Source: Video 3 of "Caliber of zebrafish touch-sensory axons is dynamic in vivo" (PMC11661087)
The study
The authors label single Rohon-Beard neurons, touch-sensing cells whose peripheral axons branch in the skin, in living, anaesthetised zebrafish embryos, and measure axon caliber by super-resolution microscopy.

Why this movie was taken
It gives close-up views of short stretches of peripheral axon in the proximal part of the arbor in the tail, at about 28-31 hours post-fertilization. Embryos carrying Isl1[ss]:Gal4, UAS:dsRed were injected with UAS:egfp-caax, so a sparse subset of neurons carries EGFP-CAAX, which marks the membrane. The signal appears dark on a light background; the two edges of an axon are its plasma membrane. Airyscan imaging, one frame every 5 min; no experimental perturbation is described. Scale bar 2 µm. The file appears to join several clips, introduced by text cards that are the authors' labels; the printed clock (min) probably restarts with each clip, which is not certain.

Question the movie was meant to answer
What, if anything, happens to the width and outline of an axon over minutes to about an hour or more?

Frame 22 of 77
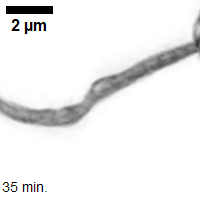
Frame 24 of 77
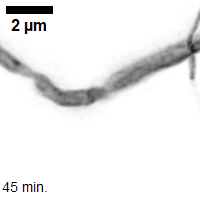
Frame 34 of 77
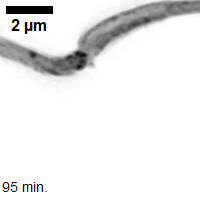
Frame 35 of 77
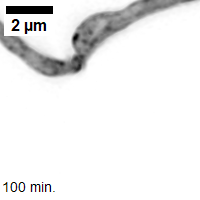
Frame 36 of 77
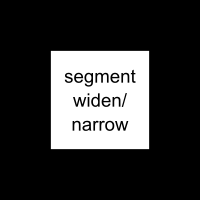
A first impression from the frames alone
Membrane-rich puncta pile up on one side of a neck, then appear beyond it as the far side balloons. Seen: EGFP-CAAX-dense puncta gather intermittently at the bend side of the neck from 50 min, form their largest cluster at 95 min, and by 100 min are reduced there while dense spots lie at the edge of and inside a 1.2 µm bulge on the other side. Inference: the neck may gate organelles, with delayed cargo passing in bursts that inflate the downstream axon. That would link caliber fluctuation to transport. Folded membrane at the kink is an alternative, and a few puncta were already beyond the neck at 80-85 min.

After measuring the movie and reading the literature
Membrane-rich dots gather beside an axon kink
In one touch-sensing axon of a living fish embryo, membrane-rich bright signal lay mainly on one side of a sharp kink in 11 of 11 late frames while the axon beyond it swelled and shrank, but the frames are too far apart to show that dots cross the kink or cause the swelling.

Three tests that the gate idea needs cannot be made here: naming the dots, following one through the neck, and repeating this in another kinked axon. The one partial test, whether signal lost on one side turns up on the other, succeeded in 1 of 4 late losses.

The clip shows one touch-sensing axon, sharply bent in the skin, with a narrow place at the bend. The first reader saw membrane-rich dots gather on one side and then appear beyond it as the far side ballooned.

The gathering is real in this axon. Bright signal was greater on the bend side in 11 of 11 frames from 50 to 100 min, or 10 of 11 at the strictest threshold. Earlier there was no bias. Separate dots are visible at 70, 90 and 95 min. The last step also matches the first reader: from 95 to 100 min bend signal falls, signal beyond the neck rises from nothing, and the far side widens from 1.14 to 1.33 µm. My first measurement missed that rise because its window included part of the neck.

Passage and cause are not shown. The largest accumulation was at 80 min, and its loss left almost nothing beyond. The far side also swelled at 5 and 25 min with few or no dots nearby, and the neck was wider, not tighter, when signal was abundant. In favour of a link, the far side widened after 4 of 4 late losses, but also in 3 of 6 other intervals (p = 0.20). Bend signal predicts far width one frame later, yet with a fixed neck the reverse relation is nearly as strong.

What the dots are is untested. The smooth membrane signal is also raised at the kink, and the 80 min blob fills the corner where the arms meet, so folded membrane probably contributes. Similar dots lie away from kinks in Video 2, so some are probably internal membrane.

The source paper already has the core. Figure 5B is the first 15 minutes of this clip, and its legend says EGFP-CAAX puncta accumulate during inflation and exit during deflation. Figures 2, 6, 7 and 8 add caliber and skin-cell data but nothing on puncta. Narrow shafts hindering organelles, and transient lysosome-filled swellings and one-sided build-up at blocks, are in print.

What remains is a one-sided accumulation in a single axon, a new example of a known kind. Two-colour imaging every second, with an organelle marker and several kinks, would settle it.

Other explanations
1. Gated cargo passing in bursts and inflating the far side (first reader), about 12%. For: one-frame lead rho 0.54-0.64; far widening in 4 of 4 late drops; far signal 0.000 to 0.016 at 95-100 min. Against: arrival beyond the neck in only 1 of 4 late drops; widening not above other intervals (p = 0.20); lead not clearly directional; bulges at 5 and 25 min with few or no puncta; neck wider during pile-up. Spots about 0.25 µm across are too small to fill a 1.3 µm bulge by volume (inference).

2. Folded or overlapping plasma membrane only, about 20%. For: diffuse signal raised, corner blob at 80 min, far spot at 100 min on the membrane edge. Against: several discrete interior spots; puncta where there is no fold.

3. Organelles held by a cytoskeletal or keratinocyte-border feature, swelling driven by skin mechanics, about 10%. For: axon is thicker on rounded skin cells. Against: that result concerns dividing cells; no skin channel here; mean caliber fall on flattening was not significant.

4. Imaging artefact alone, about 3%. The asymmetry holds at thresholds 1.3-1.6 and for both neck placements, without saturation at 95 min. Deconvolution may sharpen spots.

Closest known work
Nearest: PMC11661087, the source (opened), and PMC12114523, its published version (opened, passages). Same: this very clip; puncta accumulate with inflation and exit with deflation; cargo proposed as a cause. What is left as new: later one-sided accumulation at the kink (11 of 11 frames, one axon) and a tentative timing link to far-side width.

- PMC9406316 (opened, passages): narrow shafts said to be a great challenge for large organelles; a mitochondrion apparently squeezing through; varicosities hold mitochondria, MVBs and vesicles. Differs: cultured central axons.
- PMC8748971 (opened, passages): lysosome-filled swellings form and resolve over hours; states that lysosomes mass on the distal side of transport blocks. Differs: JIP3 knockout human neurons.
- PMC13131845 (opened, passages): model in which jammed mitochondria swell the axon. Differs: simulation.
- PMC7105375 (opened, passage): myosin control of axon diameter, discusses widening on cargo passage. Differs: rat culture.
- PMC6450671 (not opened): skin-cell sheaths around sensory neurites, a lead only.
- Wang et al. 2020 seen only as cited by the source; not found in searches 18, 23, 28.

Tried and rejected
- Hand-off across the neck. First test rho +0.12, p = 0.62, contaminated by neck signal. Repeated with larger gaps and a fixed neck: -0.26 to -0.45 whole clip, p = 0.05-0.28, with 1-3 of 19 circular shifts as negative; arrival in 1 of 4 late drops. Not established, not excluded.
- Far widening after each drop: 4 of 4 late against 3 of 6, p = 0.20. Not significant.
- Direction of the lag: reverse 0.39-0.55. Not one-way.
- Tighter neck means more pile-up: opposite sign, rho +0.55; width at the kink is uncertain because the centreline bends.
- Sharper kink means more puncta: rho 0.20, p = 0.39.
- Same-frame bend puncta against far width: rho 0.28, p = 0.22.
- Constriction clip as replicate: 11 of 17 frames, unstable neck.
- Positive control: the spot finder picks the bright pair at 10 min, gone at 15 min, as the source legend says.
- Cannot be run: organelle marker, second-scale tracking, another kinked axon with this label.

